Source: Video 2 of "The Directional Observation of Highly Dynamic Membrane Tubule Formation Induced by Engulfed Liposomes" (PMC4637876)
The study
The authors feed NIH3T3 mouse fibroblasts liposomes made of a lysine-based cationic lipid, OO4, and the helper lipid DOPE (1:3), and follow the internalized material in living cells by fast wide-field fluorescence microscopy.

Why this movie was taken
It is part of the description of internalized liposomes at a stage well after uptake; the exact incubation time is not stated for this file. Microtubules are marked with tubulin-GFP delivered by a viral vector (green). Liposomes carry a Cy5-labelled DNA oligonucleotide and are shown in yellow in the two-colour overlay. It is a single panel, with cells in HBSS at room temperature. The methods give 106 nm per pixel, so the field would be about 54 µm wide, and a camera rate of 10 Hz unless otherwise stated; no clock or scale bar is printed, and many file frames are repeats.

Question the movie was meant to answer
What shapes does the liposome-labelled material take inside the cell, and how do its shape and position change over time relative to the microtubules?

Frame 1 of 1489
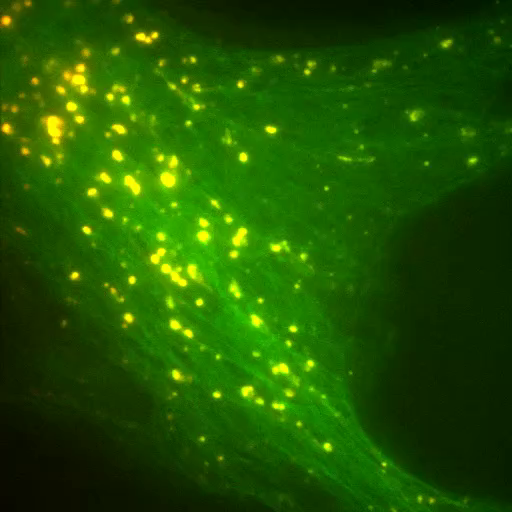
The fibroblast has taken up cationic OO4/DOPE liposomes, and their Cy5-oligonucleotide cargo now sits mostly inside discrete compartments, probably late endosomes and lysosomes given the late stage, though no organelle marker confirms this. In other cells, kinesins and dynein carry such organelles along microtubules and can pull thin tubules from their membranes, while fusion and fission remodel them. DOPE is included because it favours membrane fusion, which can help cargo escape. The movie tests whether the liposome-labelled material stays as round vesicles or changes shape, and whether it does so along the tubulin-GFP tracks. Cy5 reports the oligonucleotide, so membrane shape is only inferred.

At this moment the cell is spread, with microtubules bundled along its tapering arm and fanning more sparsely through its broad lobe. Most cargo is in round bodies about 0.5 to 1.5 µm across, dense in the thicker cell body and sparser toward the periphery. Some touch in pairs or short chains, which could mean docking, fusion or mere crowding. A few structures are not round: in the broad lobe, a thin strand nearly 4 µm long lies roughly parallel to nearby microtubules, and another slants between puncta. Motor-driven motion at about 1 µm/s would blur only 0.1 µm in a 0.1 s exposure, so these are probably tubules or aligned vesicles. Whether they extend or move needs later frames.

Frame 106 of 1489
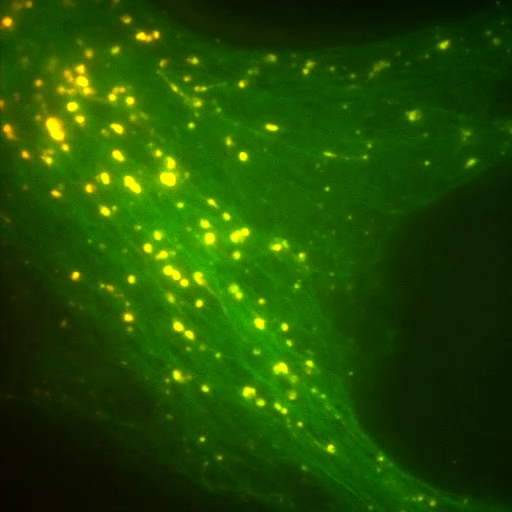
The cell is drawing out a tubule from one cargo compartment while carrying only a few others over long distances. Beside the microtubule bundles, a vesicle's thin tail lengthens from about 3 to 5.5 µm along them while its body advances only about 1 µm, so membrane is being stretched rather than moved whole. Motors probably pull it, though growing microtubule tips can also extend membrane tubes (PMC7090928). In the broad lobe near the cell body, the slanting strand stays a continuous thread of 5 to 6 µm with a shorter side thread beside it. The isolated strand farther out shifts about 1 µm toward the cell body, keeping its bead-like ends and a length of just over 4 µm. That persistence favours real tubules over chance alignment.

One vesicle at the edge of the cell body stays put at first, then travels about 5 µm nearly parallel to the microtubules and stops. That directed run suggests motor transport, but without track polarity the motor cannot be named, and repeated frames make speed uncertain. Most round bodies barely move. One touching pair has separated, so contact there was not fusion.

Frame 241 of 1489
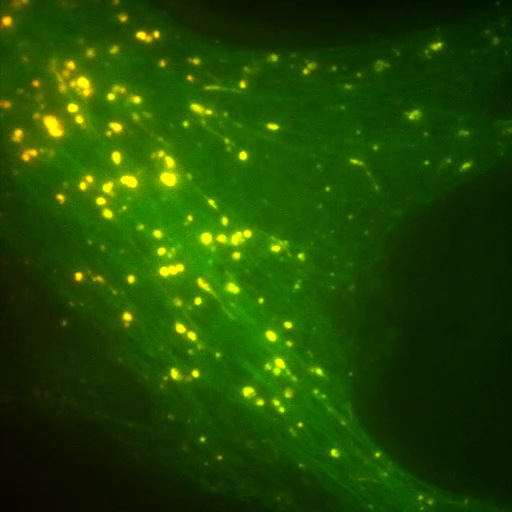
The cell now moves vesicles in opposite directions along one axis and keeps remodelling its tubules. One round vesicle runs about 7 µm toward the cell body, roughly parallel to the microtubules, meets another and slides around it. Two bodies remain, so contact again did not bring fusion. On nearly the same line, a second bright vesicle leaves the dense cell body and travels about 4 µm the other way. Such two-way traffic fits opposing kinesin and dynein activity, though neither motor is seen.

The tubules prove to be transient. The slanting thread near the cell body shortens from about 5 µm to a thicker rod of roughly 2.5 µm, its inner tip drawing in toward its outer end. Membrane tension could do this once the anchor lets go, or dynein could pull it back, as in tubules of damaged lysosomes (PMC12459091). The side thread and the rod it extends from start to slide outward, by about 1.5 µm. The isolated strand farther out travels almost 3 µm outward, reversing its earlier shift, while its outer tip swings off at a steep angle and bends it.

Beside the bundles, the tailed vesicle keeps a tubule of nearly 5 µm. A larger touching pair compacts into one oval, which could be fusion or overlap in wide field.

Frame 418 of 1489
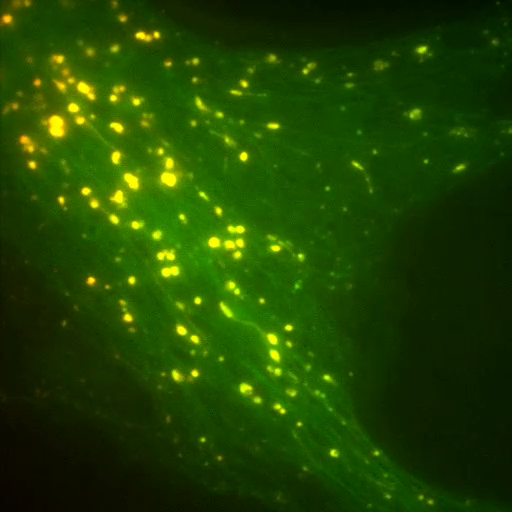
The cell carries one bright vesicle far along the microtubule axis while drawing another compartment from its front end. The vesicle that had begun to leave the dense cell body continues outward by about 7 µm, passes the inward-moving vesicle and probably the edge of a cluster without merging, and joins a row of round bodies. Two vesicles passing in opposite directions shows that this region supports traffic both ways. In the broad lobe, the rod with a thread at its front slides about 2 µm outward beside a round vesicle, thread first.

On the bundles, the tailed compartment and its tubule grow from about 5 to 6 µm overall, while the thick body follows gradually, by some 3.5 µm, toward the tapering arm. A body trailing its own tubule suggests that motors, probably clustered at the tip, pull the membrane against drag or tethering of the bulk. The tubule now curves, so it is not everywhere held straight along a track, and its tip reaches a round body. That may be a docking site, but neither fusion nor cargo transfer is shown.

Contacts remain reversible: one member of a touching trio moves away to a neighbouring group, and the compacted oval opens into two lobes again, weakening my earlier suggestion of fusion. The bent outer strand hardly moves.

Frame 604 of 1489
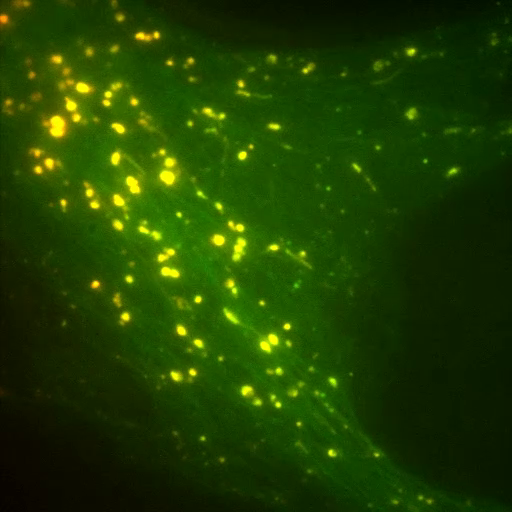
The cell keeps pulling tubules from several cargo compartments while most round bodies only jostle, so remodelling is widespread but local. Near the margin of the broad lobe, a small compact body is drawn out early in the interval into a curved thread about 3.5 µm long, which then slides outward. In a group joined at first only by a faint arc, a thread of about 3.5 µm appears beside a peripheral vesicle late in the interval and points toward the cell margin. Nearer the cell body, threads appear at changing positions, and a faint one about 4 µm long runs at a steep angle to the main microtubule axis. It may follow a sparse microtubule that is not resolved here.

Long transport continues along the lobe's edge, where one small vesicle runs over 5 µm back toward the cell body, roughly parallel to the microtubules. The bent outer strand straightens with little length change, probably because tension was applied along it. On the bundles, the long tubule becomes shorter and fainter while its body creeps about 1 µm forward, consistent with membrane retracting, though focus may contribute. At its tip, one round body swings around its neighbour without merging, which gives no support for fusion there.

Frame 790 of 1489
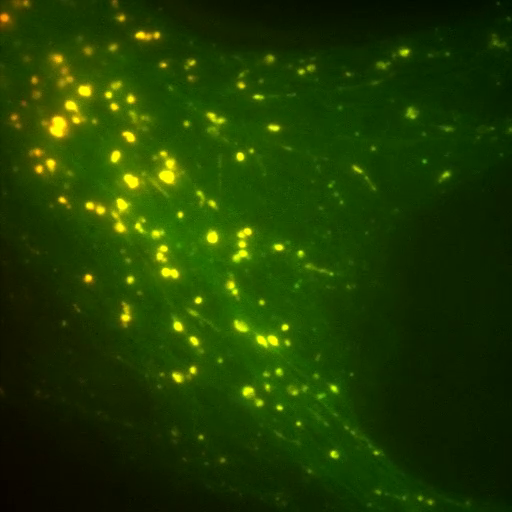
The cell converts cargo compartments between compact and tubular shapes in both directions. On the bundles, the front tubule disappears into its body, which creeps about 1.5 µm forward and ends as a thick crescent. This strengthens the retraction reading, as expected if the pulling motors let go. Nearby, a diffuse body stretches along the bundle axis into a thread nearly 4 µm long, so a rounded compartment may itself be drawn out, although sharper focus could contribute.

Whole tubules also travel. In the broad lobe, the thread beside the peripheral vesicle moves about 2 µm outward, leaving a gap behind it. It either pinched off or was only ever touching. Nearer the cell body, what is probably the same slanting thread slides over 3 µm along the microtubule axis, mostly late in the interval, past the large round bodies.

The clustered round compartments mainly swap neighbours. One pair now looks like a single oval, but earlier ovals separated again, so fusion remains unproven.

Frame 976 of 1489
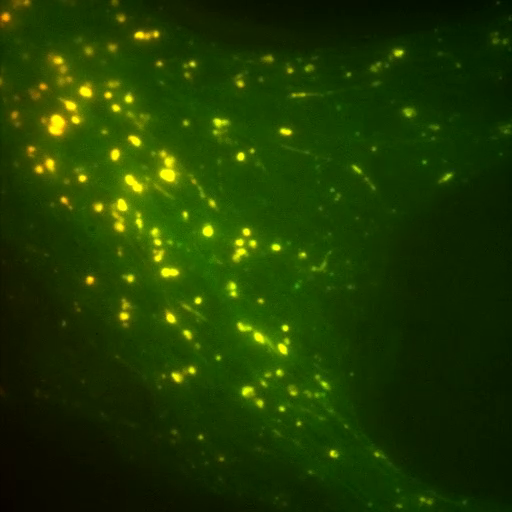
The cell transports a whole tubule-bearing compartment along the broad lobe. The rod with the leading thread, which earlier lay beside a round vesicle, advances about 5 µm outward in two quick steps, then slips back about 0.5 µm and stalls. Rod and thread together stay close to 4 µm long and parallel to nearby microtubules, so the structure is moved rather than stretched. A thread leading the body fits pulling from its tip. Beyond it, a faint line reaches toward a small body farther out, which may be a second tubule.

Nearer the margin, the thread that earlier moved outward now bends sharply as its outer tip grows about 2 µm at a steep angle to the rest. Motors may have caught a crossing microtubule, which is not resolved here.

Contacts between round bodies loosen. A touching pair near the bundles parts from about 1.4 to 2.8 µm, with a faint thread across the gap. It may be a membrane tether, or a separate tubule behind them. One large oval near the cell body resolves into two lobes, again favouring overlap or docking over completed fusion, and another vesicle leaves its partner, travelling about 3 µm. Close by, a short chain extends into a beaded strand, either a pearled tubule or aligned vesicles.

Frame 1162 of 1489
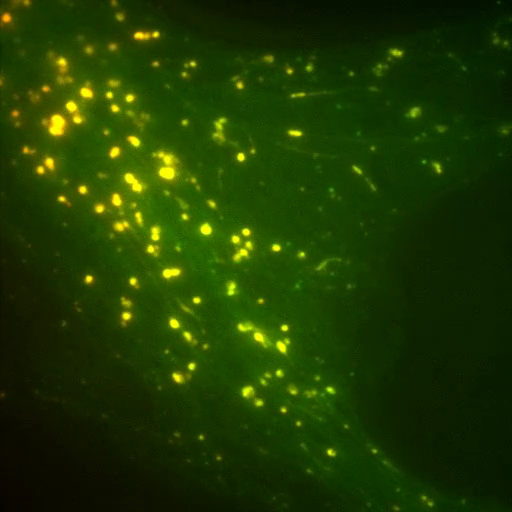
The cell keeps reshaping its thin tubules, while most round compartments move little and none shows a long run. The sharply bent tubule near the margin becomes a smooth arc about 3 µm long. Its sharp bend was therefore not fixed, as expected if motors release one track and pull elsewhere, though no crossing microtubule is resolved. Farther out, a short rod compacts and turns steeply from its earlier axis.

Near the cell body, the slanting tubule slides about 2 µm outward, lengthens to roughly 3 µm mid-interval, then shortens again, so extension and transport overlap. The rod with a leading thread barely moves, probably stalled or tethered.

Among rounder bodies, one touching pair swings nearly a quarter turn and back without separating, favouring a physical link or shared anchoring over chance contact. The parted pair near the bundles keeps its connecting thread at about 2.5 µm, modestly supporting a tether. The beaded strand now shows gaps, favouring aligned vesicles, though a thinned tubule remains possible.

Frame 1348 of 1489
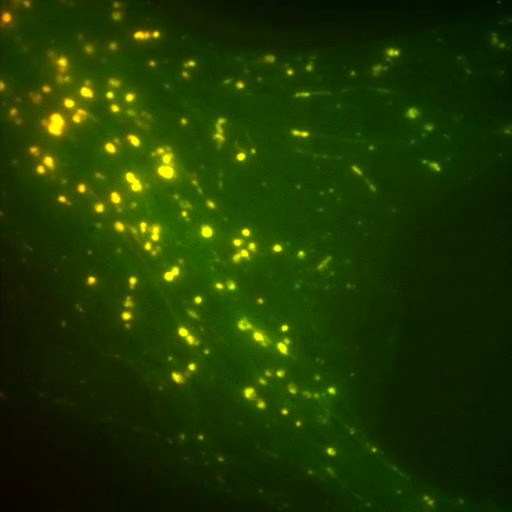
The cell spreads the cargo of one small compartment along a thin tubule and then begins to gather it back, while several other tubules shorten. Ahead of the stalled rod in the broad lobe, a compact body dims abruptly early in the interval as a curved thread appears through its position, growing to nearly 7 µm. Later the signal collects again near its outer end. Either the membrane was stretched fast, or cargo flowed along a thin tubule already there, since a faint line had linked this place to the rod's thread. The two threads remain separated by a gap.

Near the margin, the smooth arc becomes a straight rod of about 1.7 µm, and the slanting tubule near the cell body ends shorter after sliding about 1 µm outward. Retraction after motor release would explain both, although tubule portions leaving focus could contribute. The outer rod that had turned steeply keeps rotating in the same sense, by about a further 25 degrees, and does not return to its earlier axis.

In the cell body, an elongated compartment stretches outward to nearly 3 µm by mid-interval, reaches a touching pair, then rounds up beside it. Separate lobes remain, so fusion is not shown. A compact stack nearby opens into two bodies. Beside the bundles, one compartment becomes ring-like, either a curled tubule or a vesicle with cargo near its rim.

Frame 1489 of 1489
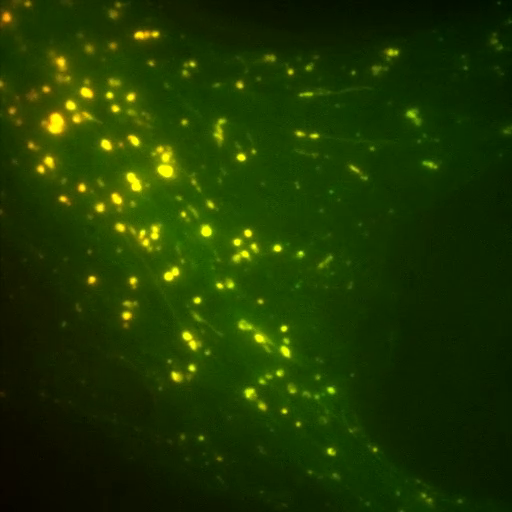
The cell ends the movie with most compartments nearly stationary: over equal spans, far fewer bodies now move more than 1 µm than early on, although tubules still form. In the broad lobe, the rod creeps only about 0.3 µm outward and its leading thread stays nearly the same length. The compact body ahead of it instead spreads again, this time inward, into a curved thread about 5 µm long whose near end meets the tip of the leading thread. Together they form an almost continuous line of 8 to 9 µm. This repeats the earlier spreading at the same place, which favours cargo moving through a lasting thin tubule over a new pull from the rod, though joining or focus cannot be excluded. Beside the bundles, a small diffuse body also draws out a thread of nearly 4 µm along their axis.

Other tubules shorten: the isolated strand farther out contracts by more than 1 µm. A neighbouring rod resolves into two bodies about 1.6 µm apart, by fission or by thinning of a connecting neck. The ring-like compartment becomes more compact, so its ring shape was transient.

Round clusters mostly stay put, and the movie ends without proven fusion or visible cargo escape.

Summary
The fibroblast holds Cy5-oligonucleotide in compartments that are probably late endosomes and lysosomes. Microtubule motors probably move them and pull tubules from them, while drag, tethers and membrane tension resist. At frame 1 most bodies are round, dense in the cell body, with several thin strands of about 3 to 6 µm already present. By frame 106 a vesicle has run about 5 µm parallel to the microtubules and a tail on the bundles has lengthened. By frame 241 one tubule has shortened, another has reversed direction, and two vesicles are travelling opposite ways along one axis; by frame 418 they have passed each other, each moving more than 10 µm in all. The tubule on the bundles retracts into its body by frame 790. A rod led by its own thread travels about 11 µm outward in bursts between frames 106 and 976, then stalls. Ahead of it, a small body spreads into a thin arc twice (by frames 1195 and 1468). Movement declines: the share of tracked bodies shifting more than 1 µm in 120 file frames falls from about 11% early to 2% late. Neither fusion nor cargo escape is shown. Only frame numbers can be given, because repeated frames and the missing clock leave real times and speeds uncertain.

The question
The movie answers partly. For shape, the answer is clear: the labelled material forms round bodies, chains, rods and thin, sometimes curved tubules, and tubules lengthen, bend, slide and shorten (frames 106, 241, 418, 790, 1162, 1348). For position, most round bodies move little, while a few vesicles and tubules travel 3 to 12 µm in intermittent, sometimes reversing steps (frames 106, 241, 418, 604, 976). Movement follows the microtubule axis: of 82 tracks over 2 µm long where an axis could be measured, 93% lie within 30 degrees of it, against about 71% when axes are shuffled among tracks. Some tubules still bend or cross that axis. Individual tracks are rarely resolved and the tubulin-GFP signal falls by about 40%, so microtubule dependence is supported, not shown. Without a membrane marker, membrane shape is inferred from cargo.

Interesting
1. Tubules can lengthen ahead of a slow body (frames 106, 418), and a small body repeatedly spreads into a thin arc and gathers again (frames 1195, 1348, 1468). Motors at a tip could pull tethered membrane, a growing microtubule tip could drag it (PMC7090928), or cargo could flow along a lasting tubule. In damaged lysosomes, opposing motor adaptors extend and retract tubules (PMC12459091). Confidence is moderate for pulling in the first case, low for the mechanism of the arc. A membrane dye, kinesin or dynein inhibition, nocodazole and EB3 imaging would separate these.

2. Some contacts last without visible merging: a trio near one cell margin stays together from frame 1 to 1489, while other ovals separate into two lobes. Tethering may outlast or prevent fusion, despite DOPE. Confidence is moderate for persistent association, low for tethering, since wide field hides overlap. Two differently labelled liposome batches with LAMP1, in confocal imaging, would test content mixing.

3. A rod in the broad lobe ends as two bodies, with a faint thread running outward beyond them (frames 1162, 1489). This may be fission of a stretched compartment, sorting cargo into two carriers, or a thinned neck still joining them. Confidence is low. A membrane dye, photobleaching one body, and dynamin inhibition would help.

4. Motility falls about fivefold while the image stays nearly as sharp. Light damage or the cell's condition in buffer at room temperature could slow transport, or fewer bodies may have remained free to move. Confidence is moderate for the decline, assuming even frame spacing, and low for the cause. Repeating the movie with less light and at 37 °C would test it.

